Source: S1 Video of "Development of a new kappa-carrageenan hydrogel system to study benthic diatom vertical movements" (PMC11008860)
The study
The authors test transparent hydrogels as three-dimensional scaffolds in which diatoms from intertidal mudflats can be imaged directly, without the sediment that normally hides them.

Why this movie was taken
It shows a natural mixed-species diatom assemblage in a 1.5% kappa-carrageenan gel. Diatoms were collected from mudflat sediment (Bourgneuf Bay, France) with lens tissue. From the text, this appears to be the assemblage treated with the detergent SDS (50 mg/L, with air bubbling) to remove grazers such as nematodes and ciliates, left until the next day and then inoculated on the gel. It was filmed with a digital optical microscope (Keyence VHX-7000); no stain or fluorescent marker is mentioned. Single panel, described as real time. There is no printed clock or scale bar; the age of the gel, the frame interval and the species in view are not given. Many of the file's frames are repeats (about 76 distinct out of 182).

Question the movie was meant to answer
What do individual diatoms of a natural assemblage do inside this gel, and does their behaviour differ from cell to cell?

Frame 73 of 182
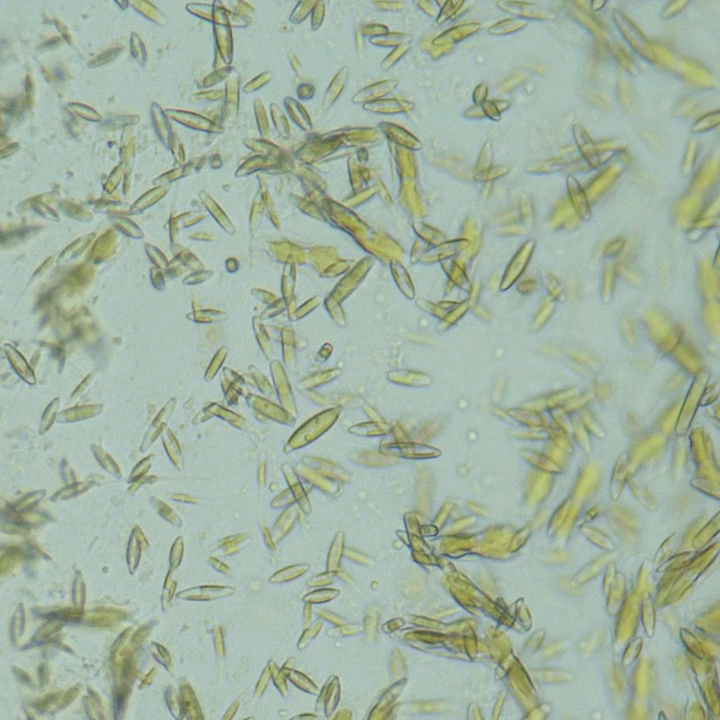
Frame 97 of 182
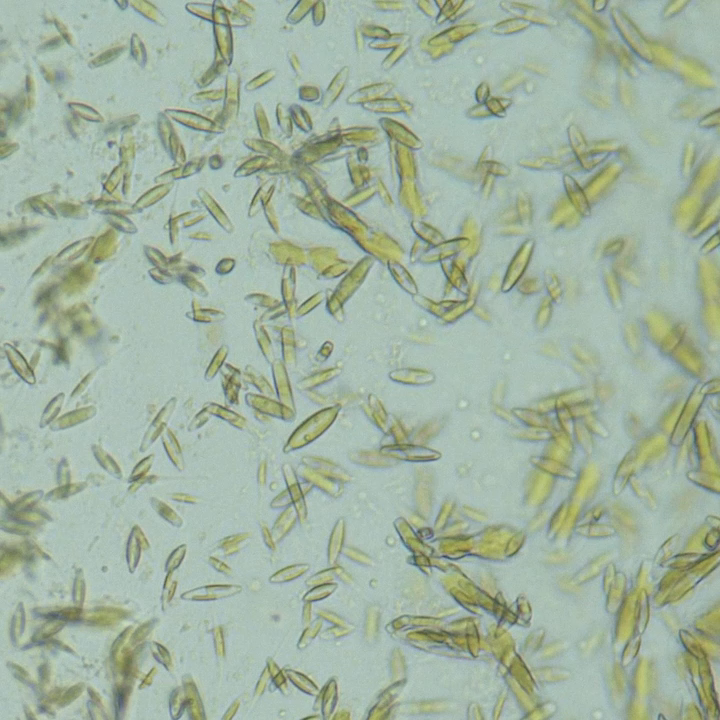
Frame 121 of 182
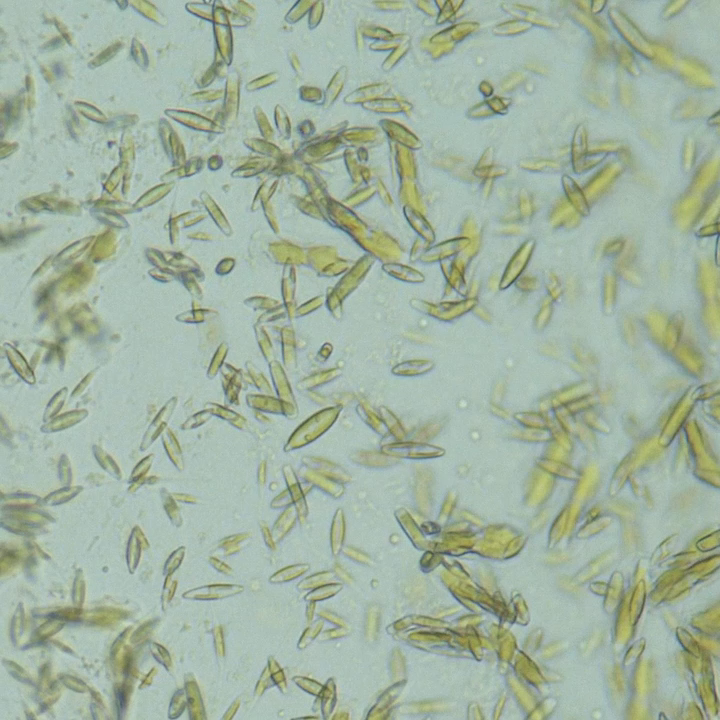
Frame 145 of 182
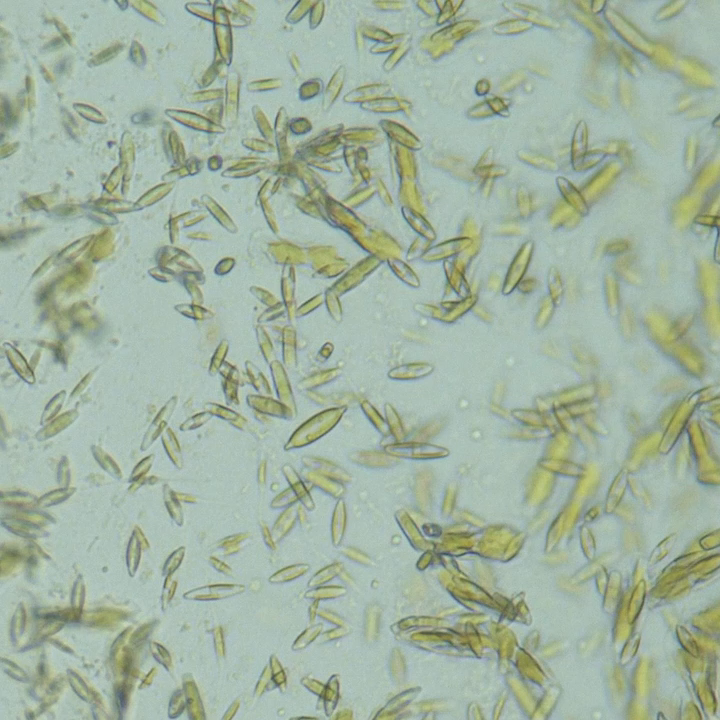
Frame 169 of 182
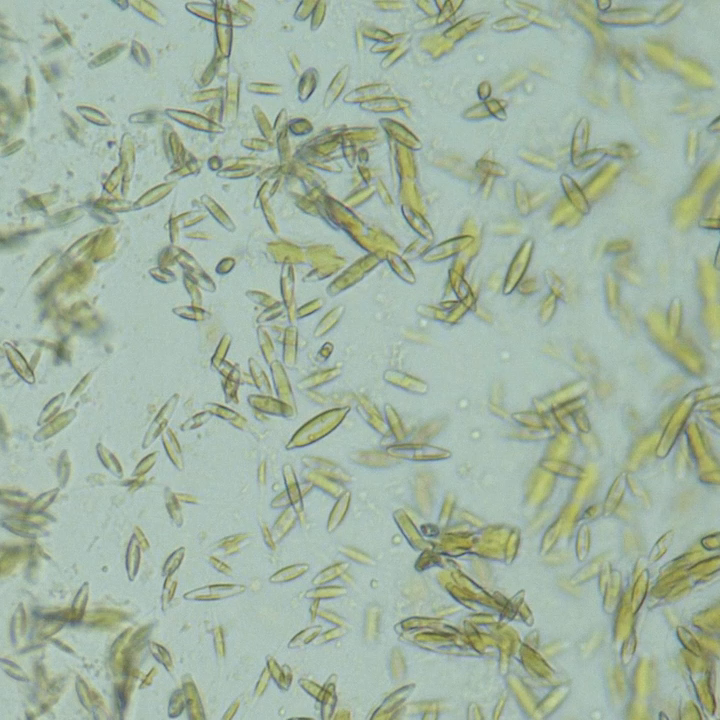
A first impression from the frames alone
One diatom repeats the same swing: steep, back to horizontal, steep again, then holds. Seen: the cell is near-horizontal at frame 62, steep by 83-88, back to horizontal by 97 and stays near there until about 124. It then swings again through oblique (134-139) to upright (145-150) and stays upright to the end. One end stays close to the same dark speck throughout. Note 4 covers only the first swing and return. Inference: a lasting hinge with reversible torque, such as reversing raphe traction or a stretched mucilage tether that loads and releases. The return is quick (about 93-97), and the second swing follows a long near-still period, which fits intermittent activity better than Brownian wobble.

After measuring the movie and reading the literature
Diatom swings back and forth near one end
One small diatom in a gel swings down, snaps back and swings down again about a point close to one of its ends, beside a second small diatom that first looked like a dark speck; what powers or holds it cannot be seen.

What this movie cannot show comes first: there is no stain, inhibitor, killed control or second movie, so the force behind the swing is untested. The swing is one cell, with two downward movements and one fast return.

Raphid diatoms glide by traction on sticky threads released through a slit. A cell gripping at only one place may turn about it. The first reader proposed such a hinge with reversible torque.

The swing is real. Drift is negligible and the cell was followed in all 76 distinct images. After a slow drift from +38 to +16 degrees it swings to -63 by frame 87, returns to -2 in three images by 94, rests near horizontal, rises to +33 by 118, then swings to -95 by 152 and holds within a degree. The rise was missed before, so the second swing does not follow a simple rest at the horizontal. The persistent steps exclude Brownian wobble.

The turning point lies inside one end rather than at its tip in three of three main movements. Hand-marked ends agree on this but differ by up to 4 pixels in position. Between frames 97 and 128 the point lies nearer the middle, so this is not one locked hinge.

The 'speck' appears to be a second diatom changing its tilt, and it wanders by about 13 pixels. Does it push? Measurements conflict. Its body is quiet during the fast return and does not track swing speed. But an earlier wider window did correlate, and the strip where the cells overlap changes strongly at several fast steps. Those windows contain the swinging cell's own edge, so they cannot settle it. A neighbour's push remains possible. Nor does the neighbour look like the footing: in four of five time windows the hinge is steadier in the image than relative to the neighbour.

Is the behaviour special? Of 18 other hand-picked cells, 17 turned by 4-44 degrees and one by 86 with a poor fit, against 126 for this one. One of the 18 also turns back and forth in place with no diatom lying against it. Pivoting near one end therefore looks ordinary here.

The source paper says only that cells keep moving; all its text and five figures were checked. Pivoting by partly adhered diatoms is already a named state, and a subterminal raphe contact is described. What remains is a clear single example of repeated two-way swinging in a natural assemblage. A longer movie with stained mucilage, focus steps and an actin inhibitor would decide between own traction, tether and neighbour.

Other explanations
1. Pushing or carrying by neighbours, about 25% (raised after a further test). For: in the strip where the two cells meet, image change is large at fast steps (11.6 at frame 94, 10.4 and 10.6 at 116-118, 10.3 at 125, 20.6 at 133); an earlier wider window gave Spearman 0.32, p=0.005 between swing speed and partner change; partner steps three images earlier correlate at 0.33, untested for multiple lags; partner position correlates with angle (rho -0.38, p=0.0006, not corrected for autocorrelation). Both windows include the pale cell's own edge, so they cannot separate cause from overlap. Against: the tighter body window shows no correlation (0.04, p=0.71), is quiet in the return (mean 1.6) and does register the 133 jump (13.9); swing 2 began before that jump.
2. Stretched mucilage tether and recoil, about 15%. For: quick return; a thin streak near the pole. Against: no rest position; a further 22 deg rise follows.
3. Rotational Brownian motion, under 2%: superdiffusive steps; sd 0.9 deg at rest.
4. Artefact, under 3%: negligible drift, continuous track.
5. Flow, under 5%: tracked cells turn by different amounts and signs.

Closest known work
Nearest, opened in passages: PMC11962607. Benthic diatoms show Glide, Reverse, Pivot and Stop; a pivot is a partly adhered cell rotating about its trailing end. Same: turning about one end, with stops. Differs: tracked single species; repeated two-way swings at one place were not found in the passages I read.
Opened in passages: PMC13056149. Contact in one-branch gliding is limited to about the terminal third of a raphe branch, and cells pivot about a short raphe segment. Same: subterminal hinge. Differs: single species tracked on a coverslip.
Opened in passages: PMC6517400. Navicula mucilage trails; no swing found.
Abstract only: PMC11420354, quasi-instantaneous gliding reversals.
Left as new: only one example of repeated two-way swinging in a mixed assemblage in gel.

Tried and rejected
Fixed pole: rejected in 3 of 3 main movements. One locked hinge for the whole movie: rejected (rms 4.0). Partner as the moving footing: not supported in 4 of 5 windows. My first claim that the partner does not drive the swings: narrowed, since windows disagree. Brownian motion: rejected. A first control-cell run printed nothing and was repeated. Dwell-time clustering was not tested: two swings are too few. No speeds in micrometres: no scale bar or clock.

